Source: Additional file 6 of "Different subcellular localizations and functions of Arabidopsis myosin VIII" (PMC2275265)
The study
The authors express fluorescent fusions of a truncated myosin VIII, ATM1(IQ-tail), which keeps the neck and tail but lacks the actin-binding motor head, in Arabidopsis roots and Nicotiana benthamiana leaves. They compare it with membrane and organelle markers to ask where myosin VIII is and what it does.

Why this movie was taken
It is one of several live recordings pairing ATM1 with an endosomal marker. An abaxial leaf epidermal cell of N. benthamiana transiently expresses, after Agrobacterium infiltration, GFP-ATM1(IQ-tail) (green) and DsRed-FYVE (magenta). The FYVE domain binds phosphatidylinositol 3-phosphate, a lipid enriched in early endosomes. Left panel: FYVE; middle: ATM1; right: apparently the overlay (unlabelled). Confocal; the two colours were acquired one after the other, not simultaneously. Images were taken every 1.3 s and play at 8 frames per second; many frames in the file are repeats (about 20 distinct of 59). No clock is printed. Scale bar 5 µm.

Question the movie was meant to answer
How do FYVE-labelled organelles behave over time in a cell expressing truncated ATM1, and how do the two signals relate in position?

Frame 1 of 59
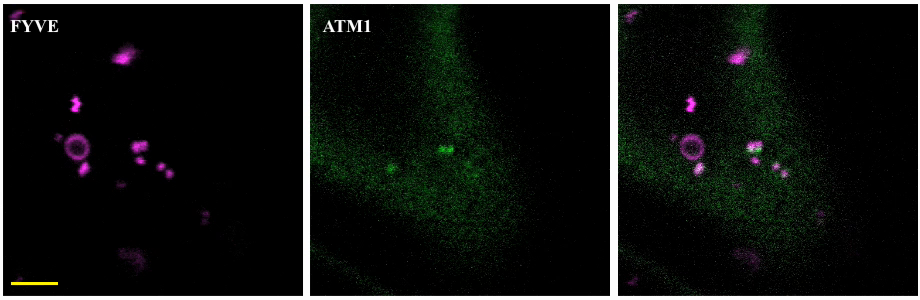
This leaf epidermal cell keeps its cytoplasm as a thin layer and strands around a large vacuole. Endosomes travel through it, sorting material taken in from the plasma membrane. DsRed-FYVE binds PI3P on their cytosolic face; in other plant work PI3P lies mainly on late, multivesicular endosomes (PMC8395082), so FYVE alone does not prove early identity. Endosome movement in plant cells depends largely on actin, with myosin XI motors driving much of the streaming. GFP-ATM1(IQ-tail) keeps the neck, which should bind calmodulin-like light chains, and the tail, thought to target cargo or membrane. Without its head it cannot walk on actin, so its position reports targeting, and it might compete with native myosin VIII.

At the start, the PI3P compartments differ greatly in size: submicron bodies, some paired or clustered, lie near a ring about 2.5 µm across. The ring is probably an optical section through a swollen endosome, with FYVE on its membrane and an unlabelled lumen. Most ATM1 forms a diffuse, finely mottled layer with two arms. This may be cytoplasm, or plasma membrane grazed by the section, since ATM1 tail forms clusters at the plasma membrane in this leaf epidermis (PMC8750215). ATM1 also concentrates on a FYVE cluster, on the body beside the ring and, more weakly, on a small nearby pair, while the ring shows no clear enrichment. Association is therefore selective. Swelling could reflect truncated ATM1, or excess FYVE occupying PI3P; one frame cannot separate these. Because the channels were taken sequentially, moving organelles may appear offset.

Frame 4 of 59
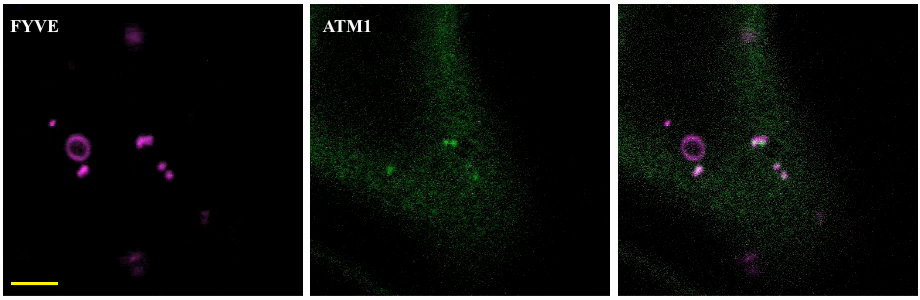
The endosomes now separate into mobile and nearly stationary ones over what is probably a single 1.3 s step. The bright paired body above the ring has left the optical section or moved too far to trace, as has the small body below the central cluster, although that one could have merged with it. If the fainter body at the top is the one seen there before, it travelled about 2.5 µm, a speed compatible with myosin XI transport along actin, though one step cannot distinguish that from bulk streaming.

The ring, its neighbour and the nearby pair barely move, perhaps because they are tethered or sit in quiet cortical cytoplasm. The central cluster shifts by less than 1 µm and its ATM1 spots shift with it, suggesting ATM1 is attached to these endosomes rather than overlapping by chance. ATM1 also faintly marks the nearby pair. The ATM1-positive bodies are among the slow ones, but so is the unenriched ring, so ATM1 need not be what holds them.

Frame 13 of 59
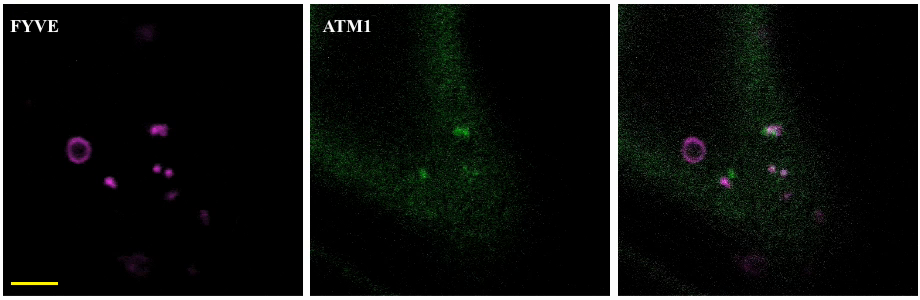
The PI3P body beside the ring now breaks away and travels toward the small pair, about 2 µm per step (roughly 1.6 µm/s), then turns sharply in the last step. My earlier grouping of it with the stationary bodies was wrong: it is intermittently mobile. Meanwhile the central cluster creeps, then moves over 1 µm in another direction, while the ring and pair nearly hold their places. Such different paths argue against one uniform flow and fit switching between actin tracks, probably driven by native myosin XI, though local streaming remains possible.

The ATM1 spot moves with the travelling body but appears displaced toward where that body had just been, even after the turn. That is the offset expected if ATM1 was recorded before FYVE, so it probably rides on the endosome. Headless ATM1 therefore does not prevent this endosome from moving. The ring keeps its size and still lacks clear ATM1 enrichment.

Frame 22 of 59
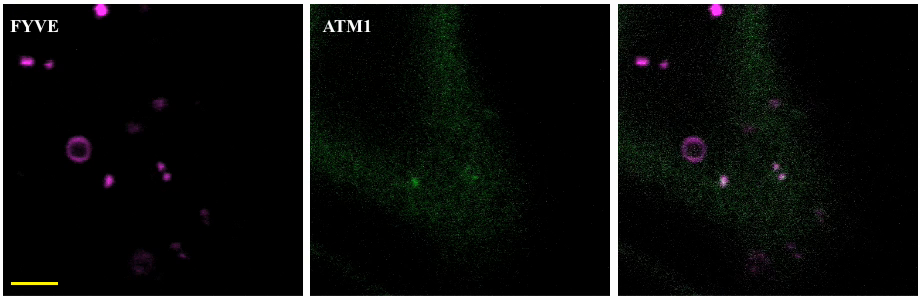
The endosome that had been travelling now parks beside the ring and shifts only slightly for the rest of the interval. Once it stops, its ATM1 and FYVE signals coincide, which strongly supports the earlier reading that ATM1 rides on it and that the offset came from sequential recording.

The central cluster shows the converse. It creeps, then its FYVE signal leaves while ATM1 still marks the old site. A fainter FYVE body about 2 µm away is probably the cluster moving out of focus; by the current frame the bright ATM1 spot has gone too. One member of the small pair also makes what is probably an excursion of about 2 µm and is back one step later, with its ATM1 spot midway along the outward path. Carrying headless ATM1 thus does not prevent departure, so pausing probably reflects intermittent motor engagement or tethering.

Bright PI3P bodies also appear briefly beyond the ATM1-rich layer, without detectable ATM1. They may run through thin strands, lie deeper in the same cell if the layer is grazed plasma membrane, or belong to a neighbouring cell expressing little ATM1. The ring remains in place, unswollen further and still without clear ATM1 enrichment.

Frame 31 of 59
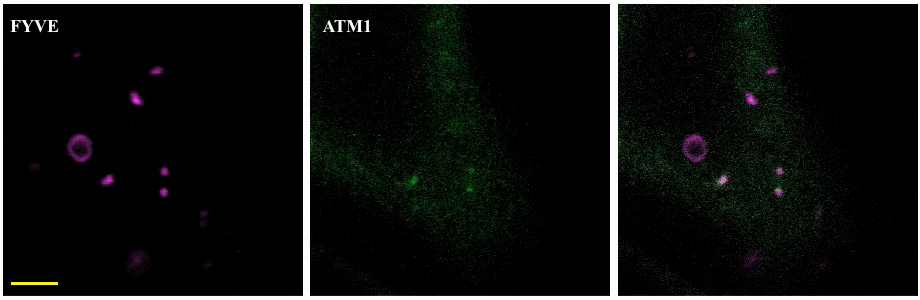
ATM1-bearing endosomes now show both behaviours at once: the body beside the ring stays parked for about 4 s with ATM1 and FYVE coincident, while one member of the nearby pair seems to shuttle again. Its distance from its steadier partner goes from about 1.3 µm to 2.4, back to 1.4, then to 2.3 µm, repeating its brief excursion of a few seconds before. Its ATM1 spot lags toward the previous FYVE position and coincides again at the end, so this is probably one endosome reversing, though other bodies pass nearby. The partner itself shifts by under 1 µm per step, so neighbours this close move independently, which bulk flow would not easily produce.

Bright PI3P bodies appear at the upper arm of the ATM1-rich layer, one apparently covering about 3 µm in a step before slowing to about 1 µm, without clear ATM1 spots. This favours one shared cytoplasm over a neighbouring cell, and genuine differences between endosomes in ATM1 binding.

The ring bears a faint bulge for one step, which could be a passing vesicle, contact or budding. It neither swells nor gains clear ATM1.

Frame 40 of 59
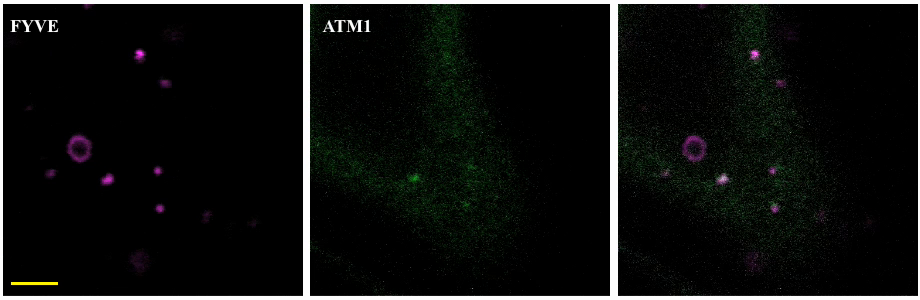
The pair of ATM1-bearing endosomes now separates, so the mobile member makes net progress instead of only shuttling. Their spacing goes from about 2.3 to 2.4, then 3.8 and 4.1 µm, with most of the gain in one step of about 1.8 µm. The steadier partner drifts less than 1 µm. ATM1 still trails the mobile endosome and becomes fainter on both by the end, perhaps through a small focus change. This uneven movement fits brief motor engagement better than steady flow, while the endosome beside the ring stays parked with ATM1 in place and undimmed.

Bright PI3P bodies come and go along the upper arm too fast to follow individually. Most show no ATM1 spot; one coincides for a single step with a faint ATM1 patch, but weak patches recur there without a PI3P body, so this may be chance overlap. That still supports unequal ATM1 binding, although sequential recording could miss ATM1 on bodies crossing the section quickly.

The ring keeps its size without clear ATM1 enrichment, and its bulge has not returned. A dim PI3P-channel body of similar width farther below stays in place while its bright patches shift. It may be another swollen endosome near the edge of focus, or several endosomes crowded around an unlabelled organelle.

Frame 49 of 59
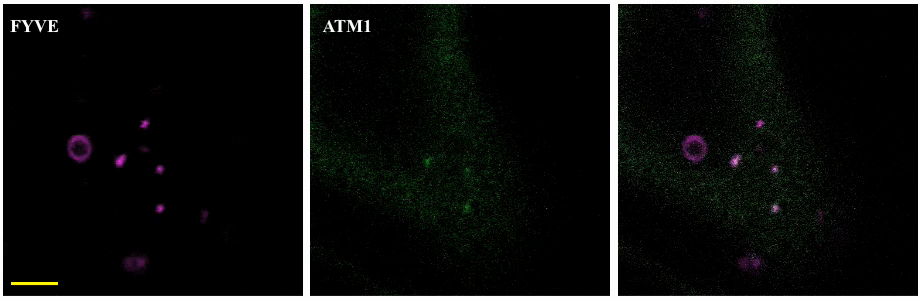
Endosomes exchange roles again: the long-parked, ATM1-bearing body beside the ring restarts while both members of the separated pair now rest about 4 µm apart. The restarting body first edges less than 1 µm, its ATM1 lagging slightly, then moves nearly 2 µm in one step with ATM1 coincident on arrival. This directly shows that carrying headless ATM1 does not lock it in place, and fits renewed myosin XI engagement or release from a tether. ATM1 is again detectable on both pair members, so its earlier dimming was probably focus or noise, not dissociation.

A PI3P body without clear ATM1 passes between ring and parked endosome just before the restart; contact might matter, but one coincidence proves nothing. A faint haze beside the ring appears and vanishes with it, favouring passing material over budding. The ring is unchanged. The dim lower body becomes two-lobed in the last step, either a neighbour arriving or a different section through it.

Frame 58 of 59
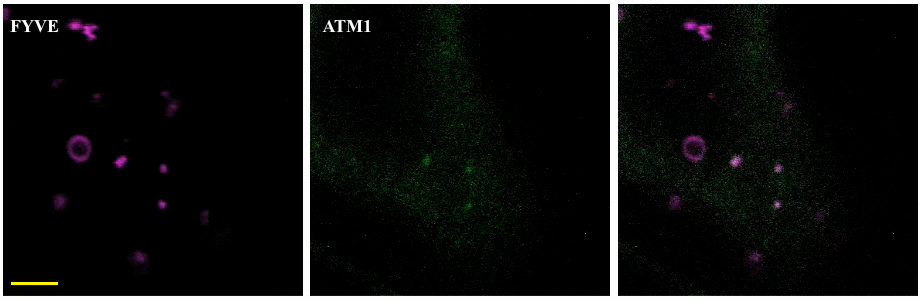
The three ATM1-bearing endosomes are now all parked, including the one that had just restarted, so its run was a brief burst between pauses. Each drifts less than 1 µm over about 4 s and keeps coincident ATM1, though fainter: the diffuse ATM1 around them has fallen to about half its starting level, probably through bleaching or slow focus drift, so dimming need not mean release.

Around them, PI3P bodies without clear ATM1 turn over quickly. Bright ones appear above and below the ring, then a bright group appears farther away. Their ragged outlines suggest motion during scanning, but the gaps are too large to link them. One probable exception at the edge of the ATM1-rich upper arm shifts under 1 µm in a step yet shows no ATM1 spot. Sequential recording cannot easily explain that, so endosomes probably do differ in ATM1 binding.

ATM1 thus tends to mark the slower bodies here, but they have also moved, and the unenriched ring never did. Without a cell lacking truncated ATM1, slowing cannot be attributed to it. The ring stays unswollen. The dim lower body becomes diffuse, then compact, so its two lobes were transient, and my suggestion that it is swollen is weaker.

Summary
Endosomes carrying PI3P fall into two groups in this leaf epidermal cell. A few carry headless ATM1 and mostly rest, moving in occasional bursts; the rest pass quickly without clear ATM1. Movement is probably on actin and driven mainly by native myosin XI. The remaining ATM1 forms a diffuse, mottled layer whose outline and part of whose fine pattern persist, so some of it may be plasma membrane rather than cytoplasm. The film covers about 25 s, estimated from 1.3 s steps. By about 5 s, the ATM1-bearing body beside the ring had left at roughly 1.6 µm/s with its ATM1 spot trailing. By 9 s it had parked with both signals coincident, and the central ATM1-bearing cluster had gone, probably out of focus. One member of the small pair seemed to shuttle from about 8 to 13 s, then stood about 4 µm from its partner by 17 s. The parked body restarted around 20 s, and all three rested at 25 s. The ring, about 2.5 µm wide and probably a swollen endosome, neither moved appreciably, swelled nor gained ATM1.

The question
The movie answers this partly. On position, the overlap is selective: ATM1 marks some FYVE bodies, and the two signals travel together. They coincide when a body rests (frames 22, 31 and 58) and separate when it moves (frame 13), as recording ATM1 before FYVE predicts. The ring and most passing bodies lack clear ATM1 (frames 31, 40 and 58). On behaviour, ATM1-bearing bodies moved less than 1 µm in 51 of 63 steps (median about 0.3 µm), whereas only 5 of 53 detections of ATM1-free bodies had a possible match within 1 µm one step later. ATM1-bearing endosomes can still pause, restart and reverse (frames 13–49), so headless ATM1 does not lock them in place. This is less absolute than the paper's companion films, where a FYVE body surrounded by ATM1 stays still (additional file 7) and ARA6 bodies carrying ATM1 are described as motionless (additional file 9). Whether ATM1 slows or enlarges endosomes remains open: no FYVE cell without it is shown, and the companion film of motile ARA6 alone (additional file 8) uses another marker. FYVE alone cannot prove that these endosomes are early; plant PI3P is mainly late-endosomal (PMC8395082). One cell cannot establish how common the pattern is.

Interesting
1. One PI3P ring stays about 2.5 µm wide, nearly still and without clear ATM1. It could be a swollen late endosome caused by excess FYVE or truncated ATM1. I am confident of the ring, but not of its cause. Count rings in cells expressing each construct alone, across expression levels, with RAB5, late-endosome and tonoplast markers.

2. Endosomes with ATM1 are slower here than those without it. ATM1 might tether them to the cortex, since ATM1 tail clusters at the plasma membrane hardly move (PMC8750215), or it might bind bodies that are already slow. I am fairly sure the groups differ in ATM1, because bright bodies that slowed to about 1 µm per step showed none above background, but unsure which causes which. Record both channels simultaneously, track many endosomes, and compare ATM1 with full-length and tail-mutant versions.

3. Individual ATM1-bearing endosomes switch repeatedly between pauses and runs. Motors could engage intermittently, or tethers to ER or plasma membrane could release them. The switching is clear; its mechanism is a guess. Image faster with actin and ER markers, then test latrunculin and myosin XI inhibition.

